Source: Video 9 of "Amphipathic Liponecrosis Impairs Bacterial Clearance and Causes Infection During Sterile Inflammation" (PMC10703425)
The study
The authors use patient samples, rodents and cultured cells to ask what fatty acids not bound to their carrier protein albumin do to immune cells and their handling of bacteria in acute pancreatitis.

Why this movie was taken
It is one of three live confocal series of J774A.1 mouse macrophages given E. coli: control (Video 7), linoleic acid (LA, Video 8), and LA followed by albumin (this one). Green is LysoTracker (acidic compartments such as lysosomes). Red is pHrodo Red E. coli; this dye brightens in acidic surroundings. LA carries a coumarin tracer (white in the paper's other movies; its colour here is not stated). Purple is albumin with Alexa 647 tracer. The grey cell image appears to be transmitted light. Single panel; on-screen labels mark additions. The caption gives E. coli at 5 min, LA-coumarin at 10 min and albumin at 20 min of recording, but its timings are not fully consistent. Stated interval 2 min; printed clock 00:00:00 to 01:30:00 (90 min). Scale bar 20 µm.

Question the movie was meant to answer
When albumin is added after LA, what happens to the LA signal in the cells and to their uptake of E. coli over 90 min?

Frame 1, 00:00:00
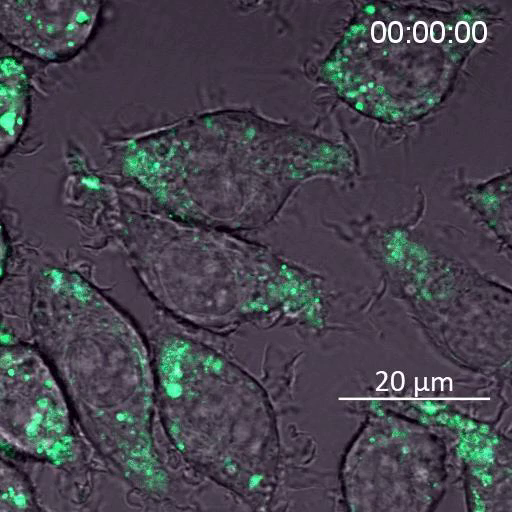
These J774A.1 macrophages are resting but ready to feed, with a well-acidified lysosome system and no bacteria, fatty acid or albumin obviously present yet. LysoTracker, a weak base trapped where the pH is low, fills many puncta in every cell, so the proton pumps (V-ATPases) that acidify lysosomes are evidently supplied with ATP. The lysosomes gather beside the nucleus and in the tapered ends of the cells, while smooth nuclear outlines and intact cell borders argue against injury. Thin protrusions and membrane folds fringe many cells; in macrophages, such actin-driven structures help catch particles.

Normally a macrophage binds E. coli, wraps it in membrane and fuses the resulting phagosome with lysosomes. pHrodo brightens as that compartment acidifies, so it reports delivery into acid as well as uptake, and its absence now is the baseline.

The experiment will test this pathway against linoleic acid. Unbound, this fatty acid can enter membranes and, in other cells, impair mitochondria and so the ATP that phagocytosis and acidification need. Albumin binds fatty acids with high affinity, so adding it later could draw linoleic acid out of the cells, or merely prevent more from entering. Whether uptake then proceeds is the open question.

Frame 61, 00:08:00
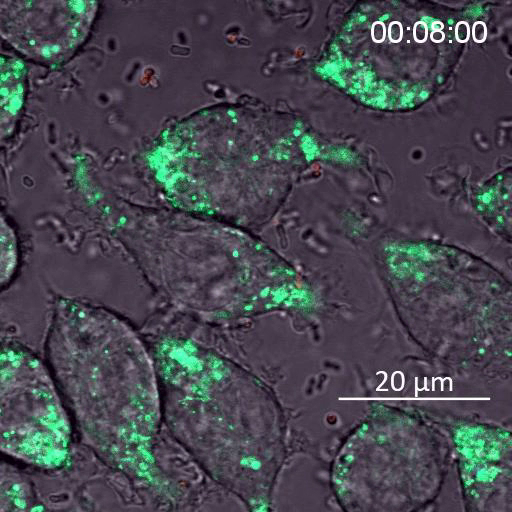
The macrophages have now met their prey, but most of this encounter is still contact rather than digestion. E. coli appear by 6 min and by 8 min lie as rods between the cells, some against cell edges and protrusions. Most carry almost no pHrodo signal, as expected in neutral medium. The faint signal on some free clumps shows that dim pHrodo alone does not prove uptake. A weak spot at the lysosome-rich tip of the middle cell could be an early phagosome or a bacterium attached to the surface.

The cells keep extending and retracting protrusions, so their actin machinery is active before LA. LysoTracker brightens in many cells, partly before bacteria are visible, so continued dye loading or a focus shift is as likely as a response to bacteria. One cell carries a LysoTracker-negative vacuole from about 2 to 6 min, probably a macropinosome (a gulp of fluid), which is barely visible by 8 min. It predates the bacteria and cannot be counted as their uptake.

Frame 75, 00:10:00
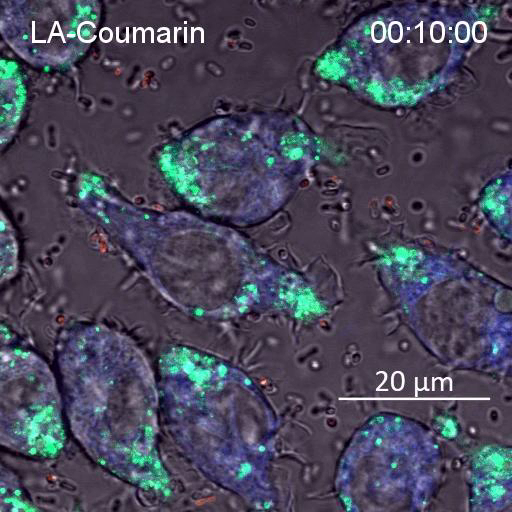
Linoleic acid has entered the macrophages within a single 2-minute interval. A new signal arrives with the LA-coumarin label, so it is most likely the tracer. It fills the cytoplasm of most cells but is much weaker over the nuclei and in the medium. This speed fits an unbound fatty acid partitioning into the plasma membrane, crossing it and spreading through internal membranes, probably the ER and mitochondria. The tagged tracer may not follow native LA exactly.

Entry has not yet collapsed the acid compartments: LysoTracker still marks dense lysosome clusters at the cell tips. Several cells look narrower and carry more short, spiky protrusions, which could be early edge retraction or active probing. Nuclear rims have also sharpened, so a focus change contributes.

More bacteria touch the cells, yet pHrodo stays dim and mostly outside them. The weak spot in the middle cell's tip is no longer there, with a similar bacterium now just outside, which weakens the early-phagosome reading.

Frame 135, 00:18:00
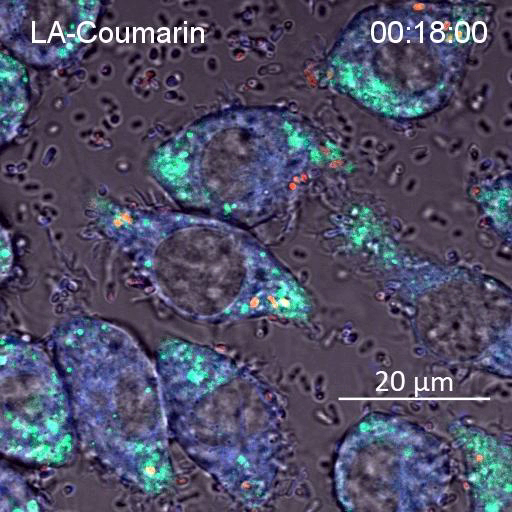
The macrophages are now ingesting and acidifying E. coli despite the linoleic acid they hold. From 14 min, pHrodo brightens inside the middle cell's lysosome-rich tip, then at its opposite end and in several neighbours by 18 min. Many of these spots overlap LysoTracker, as expected of phagosomes acidifying and fusing with lysosomes, so proton pumping still works there. Bright rods at the edge of the cell above lack clear overlap and may be early phagosomes or attached bacteria.

The LA tracer keeps building up in the cytoplasm to 18 min, so loading outlasts the first interval. Its gap at 12 min is a scan fault: a straight boundary cuts across the cell above the middle one, and cells on one side of it keep their tracer. Bacteria also gain tracer, suggesting that LA binds or enters their envelopes too.

One cell stretches a lysosome-rich process among bacteria without clear pHrodo brightening. Elsewhere some spikes and ruffles shrink, possibly an early LA effect on actin or the membrane, or ordinary remodelling. Uptake before albumin means later uptake cannot automatically be credited to rescue.

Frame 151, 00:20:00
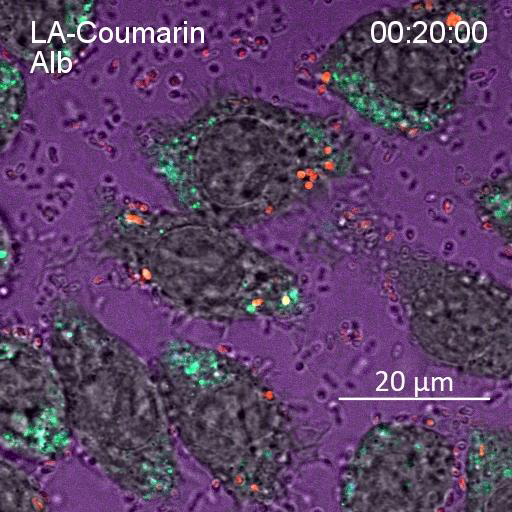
Albumin has reached the macrophages, and the linoleic acid tracer has left the cytoplasm of all of them within one 2-minute interval. Albumin fills the medium but stays out of the cell bodies, so their membranes still exclude a large protein. The tracer also leaves the bacteria, as expected if albumin binds free LA outside and draws more out of membranes; in endothelial cells, albumin likewise extracts LA and its coumarin tracer (PMC9045865). Unlike the 12 min scan fault, this loss has no straight boundary and spares no cytoplasm. A weak tracer-like residue seems to remain in the lysosome clusters, which suggests that the tracer is still being recorded.

Uptake continues: the cell above the middle one now holds a larger cluster of pHrodo-bright bacteria, and a bright one appears at the middle cell's flank. These were probably engulfed before albumin and are still acidifying. Free bacteria brighten too, perhaps partly from the albumin label, so part of the gain is not phagosomal.

LysoTracker falls severalfold overall, most obviously in the process that had reached among bacteria, while some bright puncta persist. A focus shift or dye dilution by the addition is as likely as lost acidity, since some bacteria still overlap LysoTracker.

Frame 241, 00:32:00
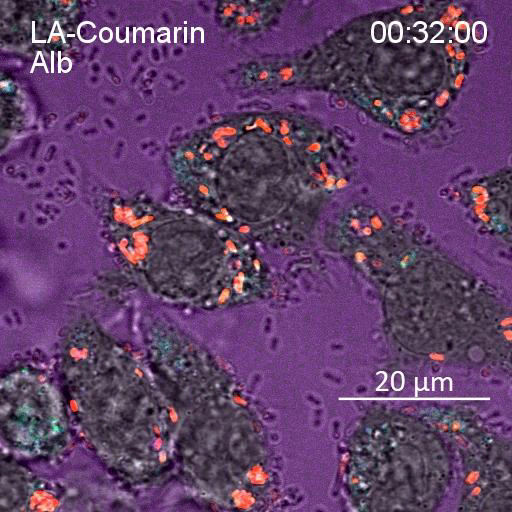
The macrophages have moved from a trickle of uptake to sustained engulfment and acidification of E. coli. pHrodo-bright rods multiply in nearly every cell, steadily rather than in one burst. The middle cell and the one above it now hold many around their nuclei, some in packed clusters, probably as phagosomes travel inward and gather. Free bacteria are mostly dim again, so this gain is mainly intracellular.

The cytoplasmic LA tracer has not returned in 12 minutes. A faint tracer-like residue lingers where the lysosomes cluster, so extraction by albumin now explains the loss better than a lost channel, and a little LA tracer may stay trapped there. Falling LA may have freed the feeding machinery, but uptake began before albumin, so ordinary progression could look the same.

LysoTracker fades gradually to a weak residue. Bright pHrodo argues against general loss of acidity; bleaching, dye dilution or lysosomes merging into phagosomes could all contribute. In the control movie, however, LysoTracker does not fade in this way while bacteria are taken up, so feeding and imaging alone are weaker explanations. The cell at the upper right extends a long process containing bright bacteria, and the right-hand cell advances and gathers several, so actin-driven movement persists.

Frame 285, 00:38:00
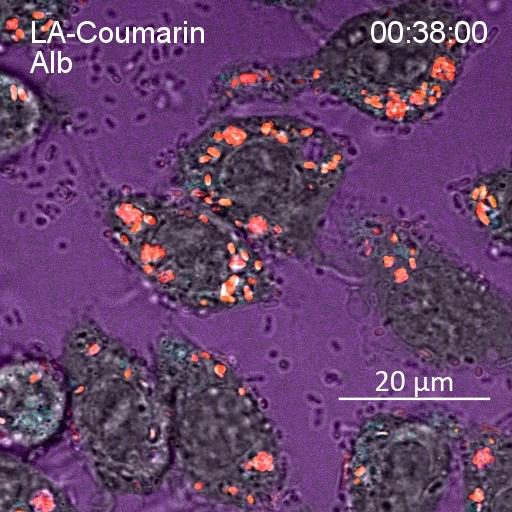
The macrophages are now packing their catch into shared compartments while still taking in more. In the upper-right cell, separate pHrodo-bright rods give way to rounded clusters beside the nucleus, and a similar cluster appears by 34 min in the cell above the middle one and persists. Phagosomes fusing, or traffic crowding them together, could produce this.

The cell above the middle one also holds an albumin-filled pocket at its outer flank. By 38 min, cytoplasm appears to surround it, with dim rods inside. This is probably a spacious phagosome or macropinosome that trapped medium with its prey and has not acidified, although a deep cup still open out of plane would look alike. Albumin inside it need not mean a leaky membrane.

The neighbour to its right draws back its front while bacteria gather nearer its nucleus, and the upper-right cell's process thins to a beaded strand, so the cells keep remodelling their edges. The cytoplasm stays free of LA tracer, further favouring extraction, but ordinary progression still competes with rescue.

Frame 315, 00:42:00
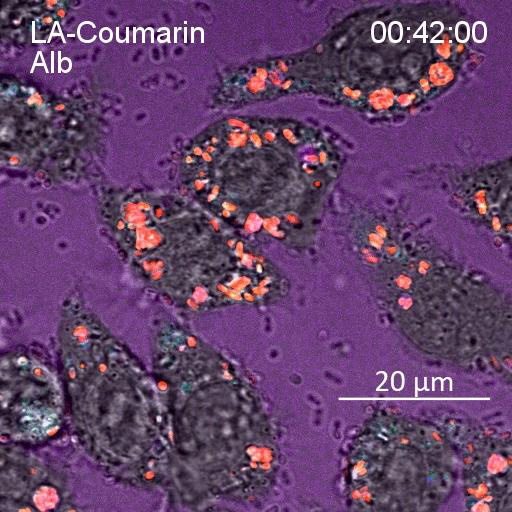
The macrophages are maturing their phagosomes, and the albumin-filled pocket now looks sealed. In the cell above the middle one, this pocket shrinks between 38 and 42 min while its albumin signal rises above that of the medium, and a pHrodo-bright rod appears in or against it. An open cup should match the medium, so this favours a closed phagosome or macropinosome that loses water, concentrates its albumin and begins to acidify. Some bacterial clusters in other cells take on a similar mixed tint, so albumin is probably being swallowed alongside the prey.

In the upper-right cell, scattered rods gather further into a few rounded masses, consistent with phagosome fusion or crowding. Its process thickens again, so the thinning I noted was temporary. The left-edge cell spreads a broad, ruffled margin and the right-edge cell extends a pointed one, showing that actin remodelling continues. The cytoplasm remains free of LA tracer, but rescue by albumin still cannot be separated from ordinary progression.

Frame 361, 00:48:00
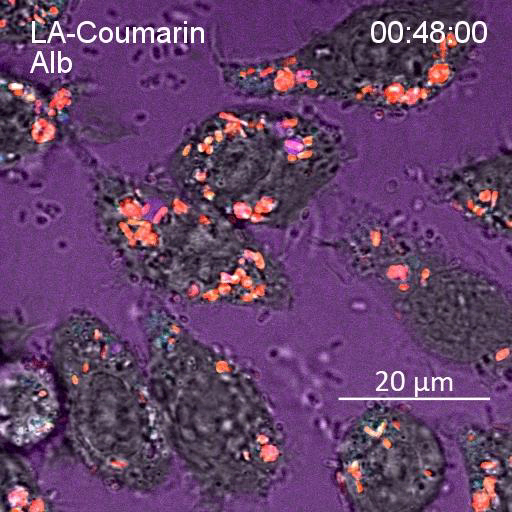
The macrophages are still gulping medium along with bacteria, now in more than one cell. In the middle cell, a round pocket about 3 µm across appears beside its bacterial clusters at 44 min, then gains albumin until it outshines the medium at 48 min, with pHrodo-bright rods against it. The earlier pocket in the cell above now tightly holds a rod bright in both pHrodo and albumin signal, with a second albumin spot nearby. This repetition supports sealed, fluid-rich phagosomes or macropinosomes that shrink, concentrate albumin and acidify, perhaps helped by fusion with one another.

The left-edge cell pulls back the broad margin I described, leaving a thin sheet, while bright clusters accumulate at its front. Some may be older phagosomes moving into focus, since so large a gain in minutes is fast for new uptake and acidification. The cell below the scale bar rounds up and separates from its neighbour, from ordinary remodelling, early division or stress. Across the field the steep rise in pHrodo-bright area levels off from about 44 min, although the bright bacteria show that earlier compartments stay acidic. The cytoplasm stays free of LA tracer.

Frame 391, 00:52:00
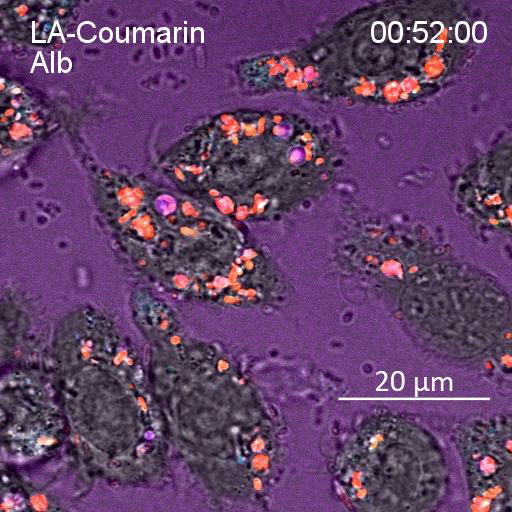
The macrophages are condensing the fluid they swallowed into compact compartments that hold prey and albumin together. In the middle cell, the albumin pocket and its flanking rods, together nearly 4 µm across at 48 min, become one round body about 2.6 µm across at 52 min. Its albumin signal strengthens, and pHrodo signal now lies within or against its rounded wall. The cell above shows the same end state, with two round albumin-rich bodies, each partly filled or lined by pHrodo signal. This supports sealed phagosomes that lose water and membrane as they mature; in bone-marrow macrophages, macropinosomes likewise shrink within minutes as their trapped tracer concentrates, driven by ion and water loss (PMC9203271). A small albumin-bright spot in a lower-left cell suggests that fluid uptake is widespread.

In the upper-right cell, rods in its process gather into a clump as the tip draws back. The left-edge cell's thin sheet narrows to a ruffled tuft. The cell below the scale bar stays round but appears to have an intact nucleus, which makes mitosis less likely.

The cytoplasm stays free of LA tracer, and many free bacteria remain uneaten, so prey is not yet limiting.

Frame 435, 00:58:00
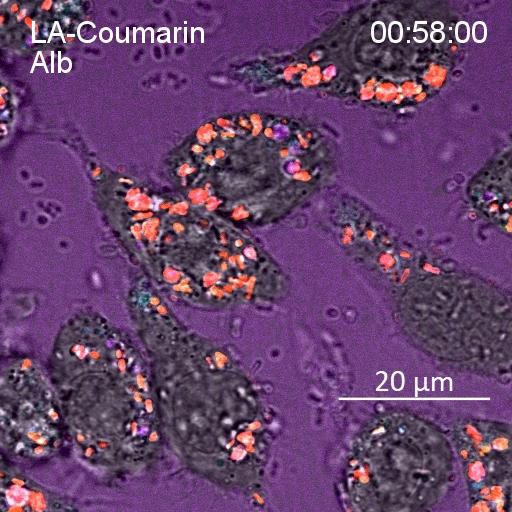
The macrophages are still loading acidic compartments with E. coli, but their swallowed albumin is proving short-lived or mobile. In the middle cell, the albumin pocket loses most of its signal between 52 and 54 min and leaves a small pale body by 58 min. Because Alexa 647 is largely insensitive to pH, acidification alone should not erase it. The pocket may have divided, passed its contents to other compartments or recycled fluid outside, but it could also have left the focal plane. The cell above favours some vertical movement: one albumin body nearly vanishes at 56 min and returns by 58 min, while the other persists but dims.

The right-hand cell narrows its ruffled front into a compact process, and more pHrodo-bright rods appear there and near its nucleus. Lower-left cells also gain rods, so uptake or acidification continues beyond the best-fed cells. The middle cell has drawn out a long process that reached the left-edge cell; as that cell withdraws, a thin strand still trails from the tip of this process, so the two may have briefly adhered. The cytoplasm remains free of LA tracer.

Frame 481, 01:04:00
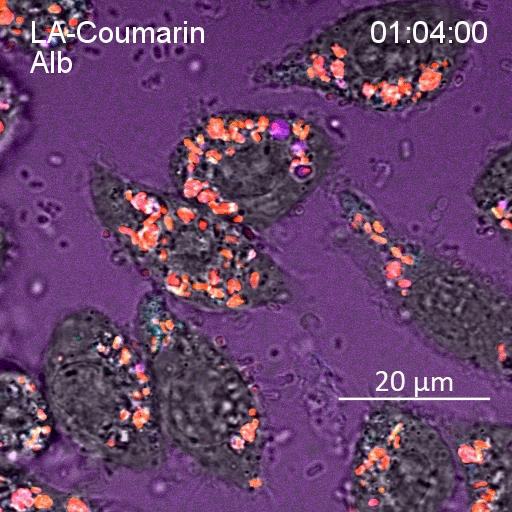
The macrophages are sorting their catch, and in the cell above the middle one swallowed albumin stays put. Its largest albumin body brightens through 62 min and remains strong at 64 min with little pHrodo of its own, so it is probably a fluid-filled macropinosome. This corrects my "short-lived" reading: loss of albumin is not general, and the earlier dimming here was probably partly focus. A nearby round vacuole holds albumin and a pHrodo-bright rod that shifts against its wall, fitting a spacious phagosome with loosely held prey.

The rounded cell below the scale bar gains several pHrodo-bright rods and clusters while its nucleus stays visible, so it is evidently still feeding, which weakens the stress explanation, although focus may exaggerate the gain. In the right-hand cell, bright rods line up along the process toward the nucleus, suggesting inward transport. The middle cell draws its thin upper strand back to a blunt tip.

The cytoplasm remains free of LA tracer, while weak LysoTracker persists mainly in lysosome-rich tips, where it still carries a tracer-like component.

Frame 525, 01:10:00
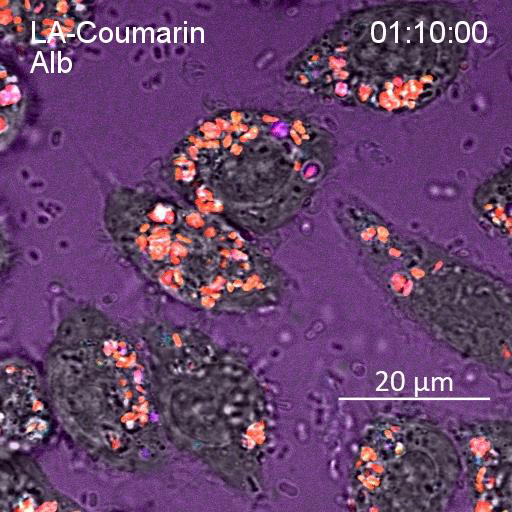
The macrophages are now consolidating captured prey more than visibly adding to it. Across the field, pHrodo-bright area has been nearly flat since about 60 min, although the middle cell and the one above it still gain. In the latter, the rod inside the round albumin-filled vacuole looks brighter in pHrodo at 70 than at 66 min, but it was almost as bright at 62 to 64 min, so the rod turning or changing focus is likelier than late acidification. The vacuole keeps its clear border and a width of about 2.5 µm. The larger albumin body nearby persists with little pHrodo, so neighbouring compartments evidently mature differently.

In the middle cell, a rounded body beside the blunt end becomes the cell's brightest spot by 68 min, pressed against pHrodo-bright bacteria as that end pulls back. It is bright in every channel, so refractile contents probably add to any pHrodo, and it lies near the pale remnant of the albumin pocket. The upper-right cell shortens its process too, as does the cell below the middle one, whose LysoTracker-rich tip loses most of its signal. Its lysosomes may have dispersed or left the focal plane. New albumin spots in its left-hand neighbour suggest continuing fluid uptake.

The cytoplasm stays free of LA tracer. Many free bacteria remain, so the slowing of net pHrodo gain, unless it reflects signal saturation, points to handling capacity rather than lack of prey.

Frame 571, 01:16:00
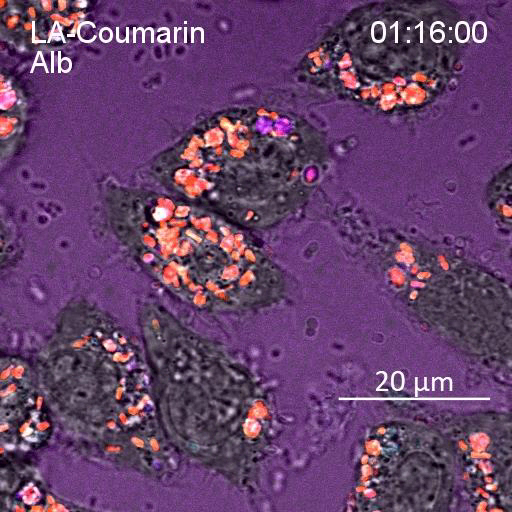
The macrophages are drawing captured bacteria inward while their fluid-filled compartments meet without merging. In the right-hand cell, pHrodo-bright rods leave the long process and gather near the nucleus by 76 min as the process thins to a pale, granular strip. This strengthens the case for inward transport, probably dynein-driven along microtubules, although retraction or focus could contribute.

In the cell above the middle one, a second albumin-rich body appears against the first by 72 min, and the two stay distinct through 76 min. The first does not shrink or dim as a simple split would predict, so the second probably moved in or came into focus. The nearby vacuole keeps its clear border and much the same width around its pHrodo-bright rod, whose position shifts at 74 min, so the rod still seems loosely held.

In the upper-right cell, rods give way to larger rounded masses. More separate rods show in the middle and lower-left cells, so new acidification may continue, but focus prevents certainty. The cytoplasm remains free of LA tracer.

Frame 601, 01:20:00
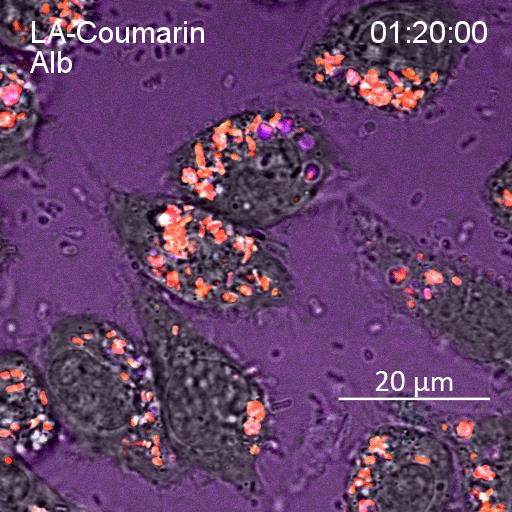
The macrophages keep rearranging sealed compartments, and their E. coli still hold together as rods an hour after uptake became obvious. In the cell above the middle one, clusters beside the nucleus resolve into separate pHrodo-bright rods at 78 min. In the upper-right cell, masses also break into rods, then look clumped again by 80 min. This weakens my fusion reading: some "rounded masses" are probably crowded phagosomes whose appearance depends on the focal plane, which shifts here as nuclear rims sharpen.

In the cell above the middle one, a third, paler albumin body joins the persistent pair, probably by moving in or into focus. Its rod-holding vacuole again shows a clear border with pHrodo to one side, so it has not collapsed onto its prey. In the right-hand cell, a similar bordered vacuole surrounds a pHrodo-bright mass.

The cell above the middle one retracts its tapered end while the left-edge cell spreads a new sheet, so motility persists. LA tracer remains absent from the cytoplasm, without evidence of renewed loading.

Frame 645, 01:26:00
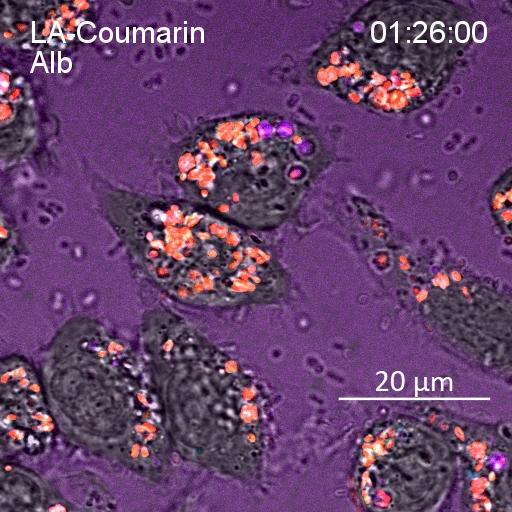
The macrophages are moving sealed compartments in both directions while prey digestion stays incomplete. In the right-hand cell, a bordered vacuole holding a pHrodo-bright mass shifts outward into the process by 86 min, and small bright spots appear farther along it. Inward transport is therefore not one-way, as I implied: kinesin probably competes with dynein on the microtubules, although movement of the process itself could contribute.

In the cell above the middle one, the rod-holding vacuole moves toward the nucleus and keeps both its clear border and pHrodo signal, so it remains spacious and acidic. Its three albumin bodies stay distinct, showing that neighbouring compartments need not fuse. A new albumin-rich body appears in the lower-right neighbour by 82 min and persists, from fluid uptake or entry into focus.

The cell below the middle one retracts its tapered upper end to a blunt edge. LA tracer remains absent, while pHrodo-bright clusters persist.

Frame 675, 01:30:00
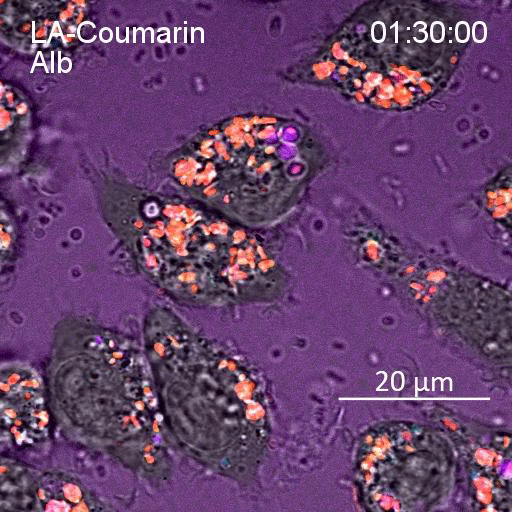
The macrophages end the recording alive, motile and full of acidified E. coli. The upper-right cell pushes out a new tapered process by 88 min, and nuclei and cell borders remain intact.

In the cell above the middle one, the three albumin bodies crowd together beside the rod-holding vacuole without visibly merging. Two show distinct pHrodo patches inside or over them at 88 min, and one still does at 90 min. This weakens my reading of these bodies as pure macropinosomes: some probably hold bacteria, although overlap in depth could look similar.

The right-hand cell's process shortens, yet its pHrodo-bright mass moves about 2 µm farther toward the tip. Retraction would carry it the other way, so outward transport remains the better explanation. In the middle cell, the very bright body at the blunt end parts from the pHrodo clump and stands alone as a round, refractile body almost without pHrodo, so it is probably not a mass of bacteria.

The cytoplasmic LA tracer has not returned in the 70 minutes since albumin, consistent with lasting extraction. Uptake clearly continued after albumin, but it began beforehand. In the LA-alone movie, two cells keep their tracer and show almost no pHrodo-bright bacteria inside, which favours rescue; because those cells met LA well before bacteria, the comparison is not exact.

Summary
These macrophages bind E. coli with actin-rich edges, engulf them, and deliver them to compartments acidified by proton pumps, where pHrodo brightens. They begin with lysosomes rich in LysoTracker (0 min), and bacteria reach them by 6 min, mostly dim and outside. The linoleic acid tracer fills the cytoplasm at 10 min and keeps building to 18 min, probably by partitioning through membranes; its gap at 12 min is a scan fault. pHrodo-bright bacteria nevertheless appear inside cells from 14 to 18 min, many overlapping LysoTracker.

Albumin fills the medium at 20 min but stays out of the cytoplasm, and the cytoplasmic tracer is gone. This fits albumin binding the fatty acid outside and drawing it out of membranes. Intracellular pHrodo then rises steeply to about 44 min and more slowly to about 60 min, after which the field total is nearly flat; the middle cell and the one above it keep gaining to about 76 min. Albumin-rich pockets appear from 38 min, some shrinking and concentrating, probably as sealed macropinosomes or spacious phagosomes. Cells remain motile with intact borders to the end, while many bacteria stay rod-shaped.

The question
When albumin arrives at 20 min, the LA tracer leaves the cytoplasm of every cell within one interval and does not return through 90 min. The 12 min gap does not weaken this, because it is a scan line cut straight across cells. A faint tracer-like residue in lysosome clusters suggests that the tracer was still being recorded and that a little LA may stay there. In endothelial cells, albumin likewise extracts LA and its coumarin tracer (PMC9045865), though tagged LA may not behave exactly like native LA.

Bacterial uptake and acidification clearly continue after albumin: compare the few bright bacteria at 20 min with the packed cells at 48, 70 and 90 min. In the LA-alone movie, two cells keep and increase their tracer, show almost no pHrodo-bright bacteria inside, and bleb by about 64 min. The control cells take up and acidify bacteria throughout. This pattern favours rescue by albumin, but does not prove it: here bacteria came before LA and uptake began before albumin, while the LA-alone cells met LA about 20 min before bacteria.

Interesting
1. LysoTracker falls sharply at 20 min and fades while pHrodo stays bright. It also fades with LA alone but not in the control, so LA exposure is a better lead than bleaching or fusion with phagosomes alone, although dilution by the albumin addition could contribute here. The fading is clear; its cause is not. Test with a ratiometric pH probe and LAMP1, plus albumin without LA and LA without bacteria.

2. The cell above the middle one keeps several albumin bodies distinct to 90 min, beside a spacious vacuole holding a pHrodo-bright rod that stays about 2.5 µm wide from 60 to 86 min. Neighbouring compartments may mature differently, and swallowed albumin could carry linoleic acid inward. I am fairly sure they stay distinct, but not what they contain. Test with 3D imaging, Rab5, Rab7 and LAMP1 markers, and separately tagged LA and albumin.

3. Many bacteria remain rod-shaped after about an hour in acid. Degradation may lag behind acidification, with or without killing; whether LA contributes is unknown. I am confident of the shape, but shape does not show viability. Test with gentamicin protection and colony counts, and a cathepsin activity probe, across all three conditions.

